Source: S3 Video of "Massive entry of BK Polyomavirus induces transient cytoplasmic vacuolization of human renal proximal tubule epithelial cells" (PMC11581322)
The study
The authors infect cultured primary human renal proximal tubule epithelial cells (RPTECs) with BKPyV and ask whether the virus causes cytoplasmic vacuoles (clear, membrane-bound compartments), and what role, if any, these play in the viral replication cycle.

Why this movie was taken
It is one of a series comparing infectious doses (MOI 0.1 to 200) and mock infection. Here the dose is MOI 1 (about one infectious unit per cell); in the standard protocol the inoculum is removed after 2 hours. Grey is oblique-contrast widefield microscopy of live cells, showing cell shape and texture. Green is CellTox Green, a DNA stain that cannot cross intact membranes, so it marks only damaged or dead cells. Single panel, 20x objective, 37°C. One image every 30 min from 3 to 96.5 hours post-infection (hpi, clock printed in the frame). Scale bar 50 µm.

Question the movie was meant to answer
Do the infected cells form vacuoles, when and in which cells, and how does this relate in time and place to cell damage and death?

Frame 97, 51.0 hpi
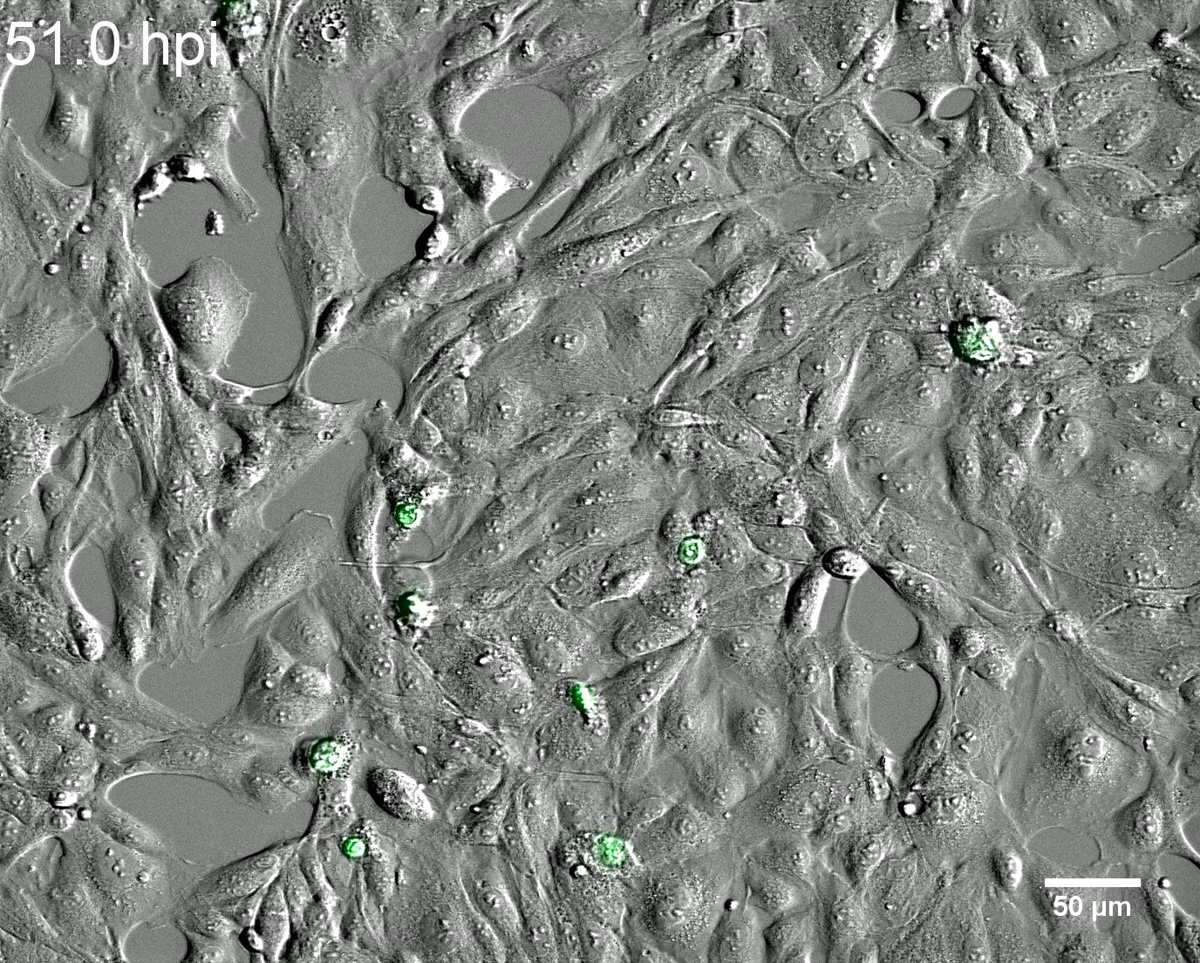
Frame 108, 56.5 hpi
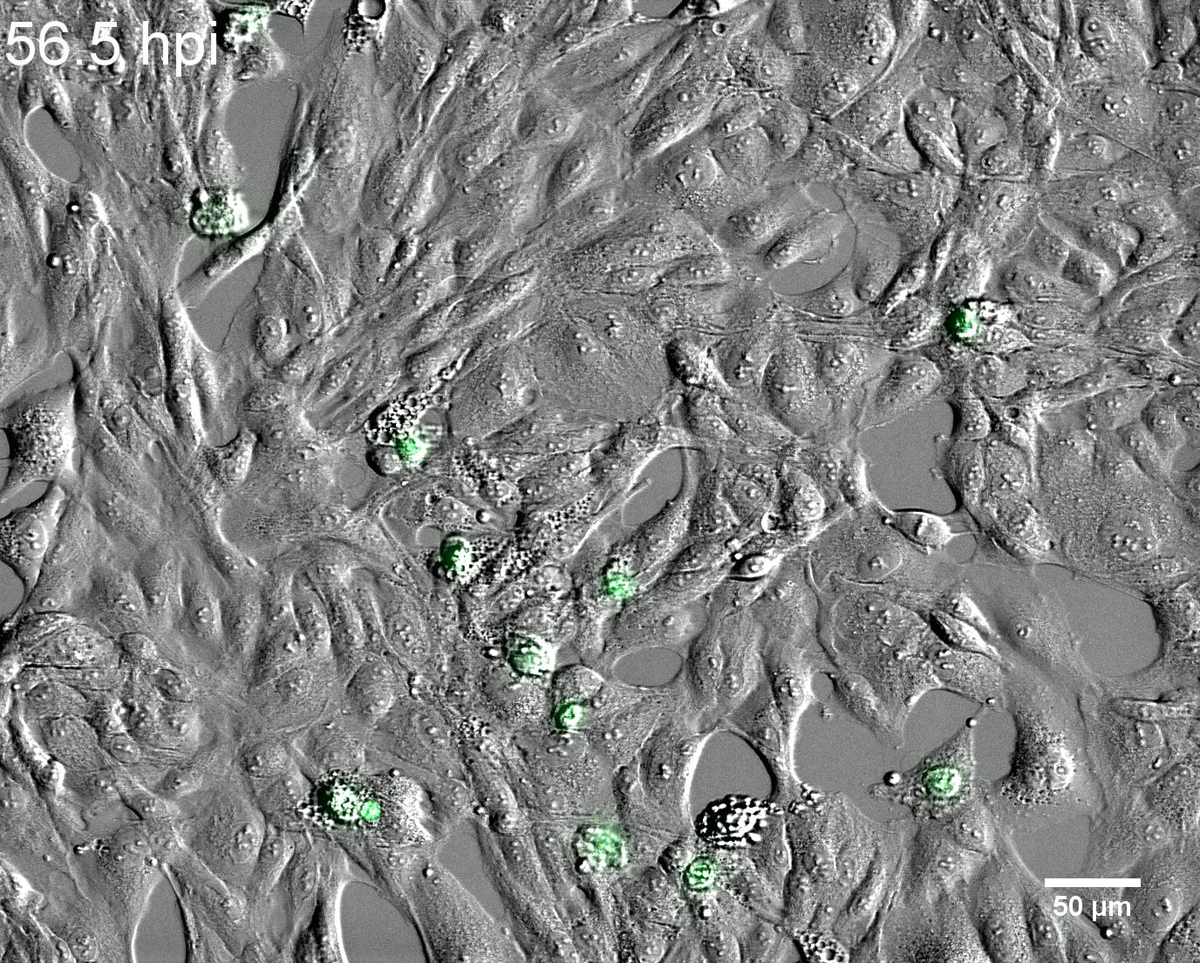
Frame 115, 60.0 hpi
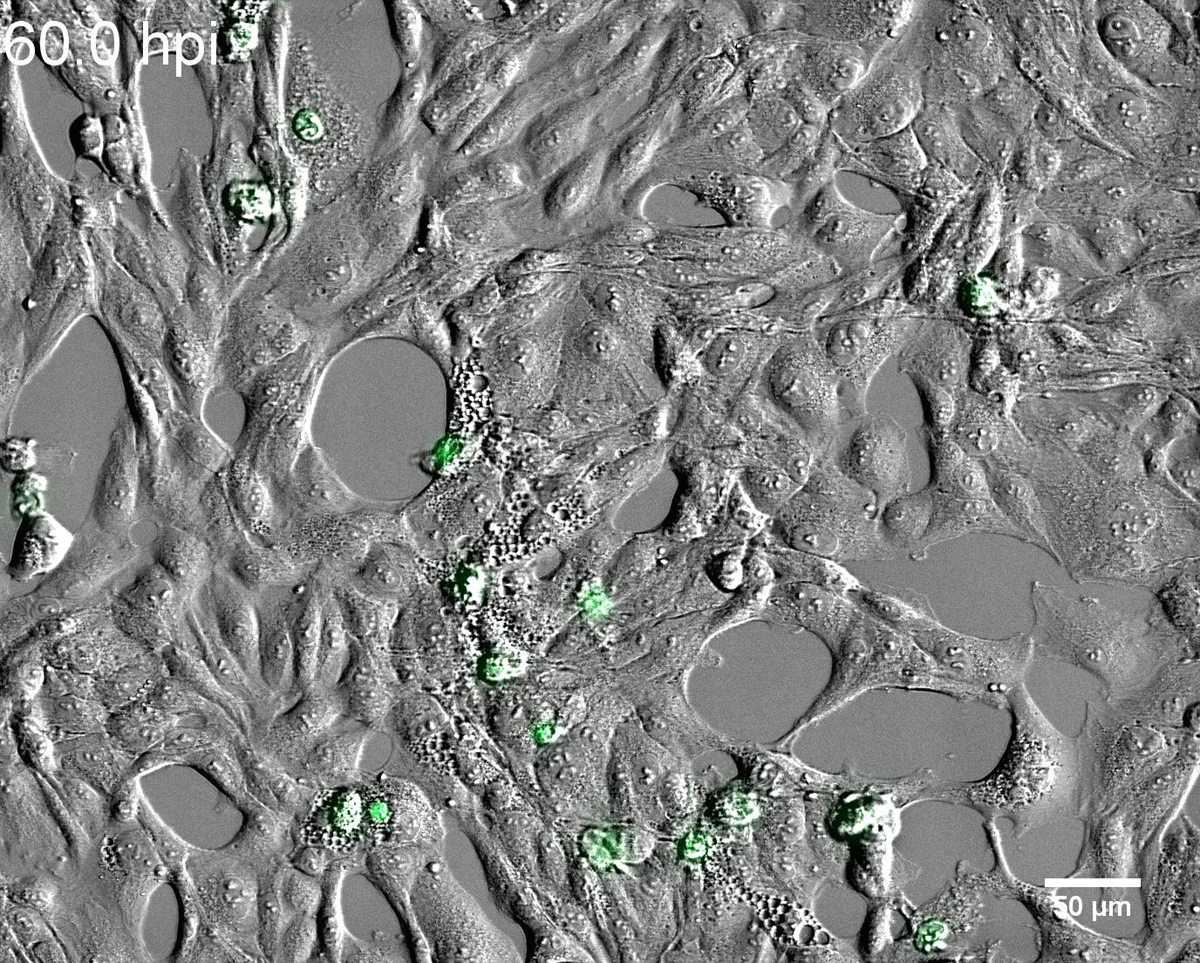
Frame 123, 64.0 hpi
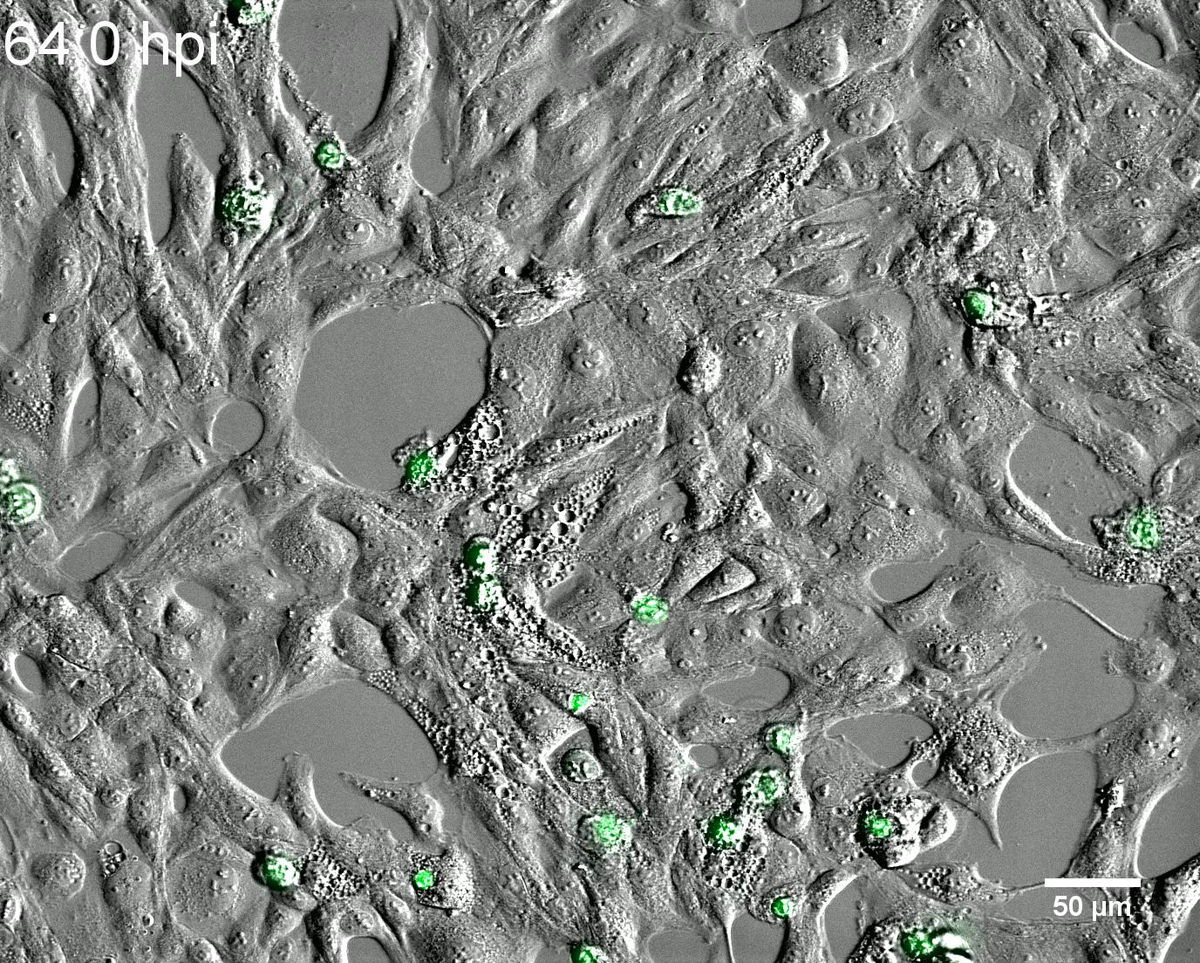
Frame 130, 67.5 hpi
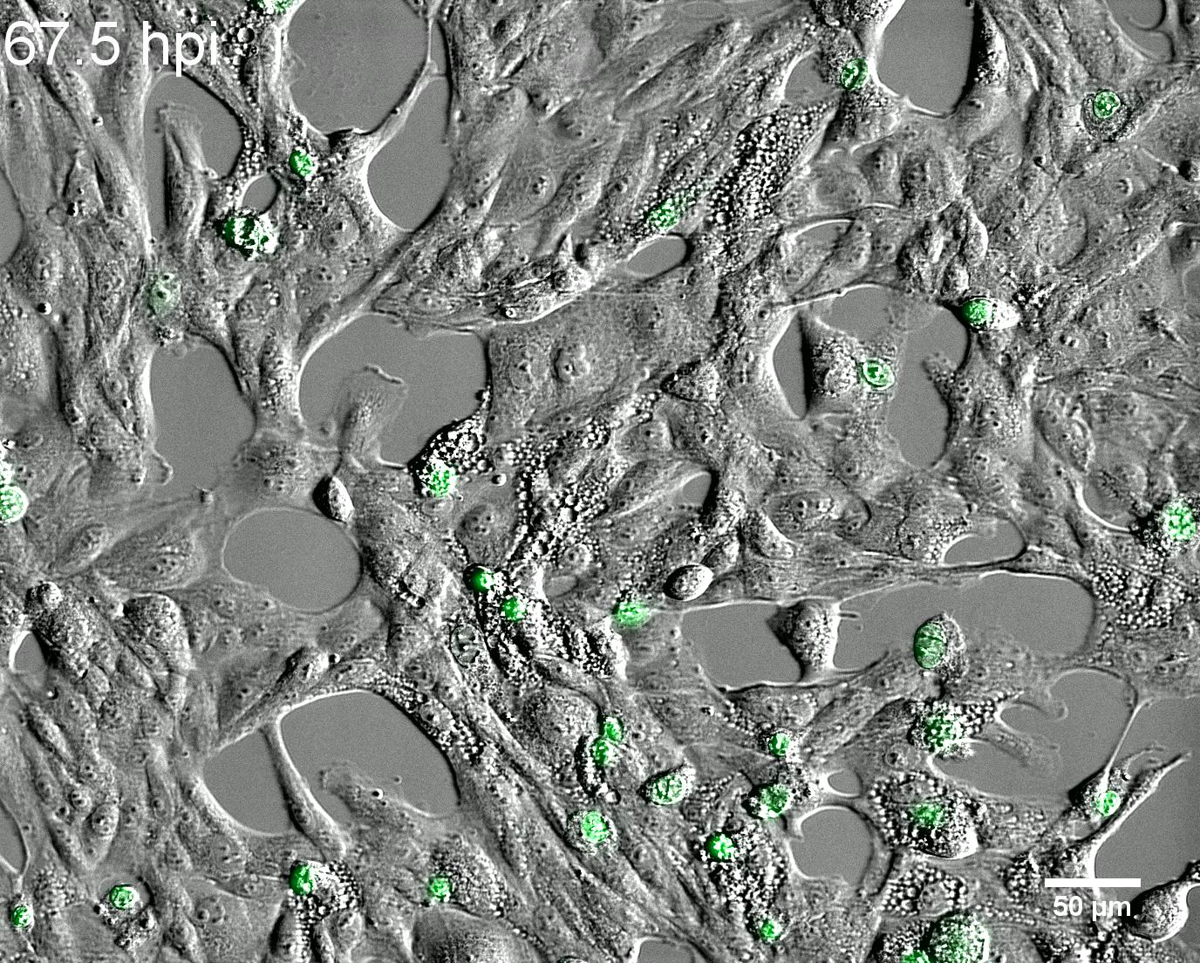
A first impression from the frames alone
Neighbours turn foamy within hours of an adjacent cell losing membrane integrity, too fast for a new replication cycle. Seen: beside the upper-edge cell that stains by 48.5 hpi, vesicles fill a neighbour from about 49 hpi. Left of centre, foam crowds a stained body by 52-53.5 hpi. In the upper sheet, a flat cell has a stained nucleus by about 61.5 hpi, an adjacent elongated cell is vesicular by 63.5-64 hpi, and a foamy fan is obvious by 67-70 hpi. The delays are roughly 0.5-6 h. Known: large T takes about a day to appear, so these neighbours cannot be vacuolating because of gene expression from virus received at that rupture. Companion data: MOI 200 vacuolates cells by 7 hpi. Inference: each rupture delivers a local high-MOI entry event, so vacuoles report the dose of arriving virus rather than replication inside the foamy cell. Alternative: the neighbours were already infected and independently late in their own cycle.

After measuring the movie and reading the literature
Cells beside bursting infected cells fill with vacuoles
After about half of the counted deaths in this culture (21 of 37, against 8 expected by chance), kidney cells close to a bursting BK-virus-infected culture cell gained vacuoles within 8 hours, an effect the source paper already reports and attributes to released virus.

First, what limits the claim. Only 8 of 37 ruptures were followed by a clear foam rise within 4 h, not significantly above the 4.7 expected at random positions. By 8 h it was 21 of 37 against 8.2. Of 8 isolated early ruptures, 1 responded, and their mean matched controls at 8 h. The decisive tests, staining each foamy cell for viral proteins or imaging arriving virus, cannot be run on this movie.

Within those limits the observation is real. At the upper edge a cell stains at 48.5 hpi and neighbours are vesicular from about 49 hpi. Left of centre, stain comes at 50.5 hpi and adjoining cells foam by 54-55.5 hpi. In the upper sheet, stain comes at 61.5 hpi, a neighbour is vesicular by about 63.5 hpi and foam spreads to 70 hpi; that dying cell was itself vesicular beforehand.

Averaged over 37 ruptures, foam 18-40 µm away rises from 0.018 to 0.188 by 8 h, against 0.032 to 0.081 in time-matched controls. It is weaker at 40-65 µm, absent at 100-150 µm and not raised before staining. The excess survives a bootstrap over clustered ruptures (0.115, interval 0.043-0.179). Counts by 8 h are 11 of 26 at MOI 10, 4 of 13 at MOI 0.1 and 0 of 12 in mock, though the mean excess at MOI 0.1 is not significant.

The movie shows order and distance, not cause. The cause rests on the paper: neutralizing antibody from 24 hpi suppresses late vacuoles without a significant change in death or progeny DNA; late vacuoles carry endo-/lysosomal markers; virus-like particles alone vacuolate cells early without a late wave. Two of the reader's phrases go too far. "Each rupture" is contradicted by 16 of 37. Timing alone does not exclude prior infection, since 57% of vacuolated cells at 72 hpi express LTag.

The finding is not new. The abstract states that late vacuolization mainly affects cells neighbouring lysed cells; the Results cite this movie for "only a few hours after lysis" and propose high local progeny; the rebuttal and Discussion repeat it. SV40 work had already tied late vacuoles to released progeny (PMC4807364). S8 Fig, which shows the effect at MOI 0.1, was unavailable. What remains is a controlled distance-time curve and the count of silent ruptures, which may be uninfected cells. I score it low: correct, but the paper's own conclusion.

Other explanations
1. Neighbours infected from the start vacuolate independently, late in their own cycle. For: MOI 1, 57% LTag-positive, and only 8 of 37 responses by 4 h. Against: distance grading, no pre-stain excess, antibody at 24 hpi removes most vacuoles. About 0.06. Prior infection probably neither prevents nor is required for foam.
2. Non-viral debris or damage signals. Against: 0 of 12 mock deaths respond; antibody effect. About 0.03.
3. Foam belongs to dying cells, or foamy cells die. For: the upper-sheet source was vesicular before staining. Against: rise remains outside the 18 µm mask and at 40-65 µm; no pre-stain excess around the body. A local contribution is likely; about 0.03 as main cause.
4. Local crowding or shared timing: deaths and foam cluster without one causing the other. For: the 8 isolated early deaths show no mean excess at 8 h. Against: 19 isolated deaths overall do (0.109 vs 0.043), though I did not test those separately for significance; mock negative.
5. Contrast drift: texture rises in mock too, but controls are time-matched.

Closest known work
PMC11581322 (source, opened): same observation and explanation. Left as new: only the distance-time curve with controls and the count of responding and silent ruptures.
PMC4807364 (SV40, opened in passages): late vacuolization is caused by released progeny re-binding GM1; early and late vacuoles share a cause. Differs: SV40, CV-1 cells, culture-wide; no single-cell neighbour timing in the passages read.
PMC10491296 (polarized RPTECs, opened in passages): BKPyV lysis filmed with CellTox, vacuolization from 72 hpi, no neighbour link in the passages read.
PMC7650553 and PMC9027570 (search openings only): SV40 Ras-MAPK vacuolization; ER stress in BKPyV nephropathy.

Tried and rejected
Bright-spot density rose in mock too and was dropped; absolute mean texture also drifts in mock. Late events (frames 138-171) gave no excess (-1 to +4 h, p = 0.18), as foam was already widespread. The count of responders within 4 h is not significant in any movie. MOI 10 at 18-40 µm had no mean excess at +4 h (p = 0.27). My first cut-off used foam level (7 of the first 14 by +8 h); counting the rise instead gives 5 of 14, and I use that. The upper-sheet death is not among the 37 events, probably because its stain fragments, so the group result does not rest on it. Tests that could not be run: per-cell LTag/Vp1 staining, virus imaging, per-cell onset tracking. S6 was not measured because its panels differ in contrast and carry borders; its later decoded frames are black.

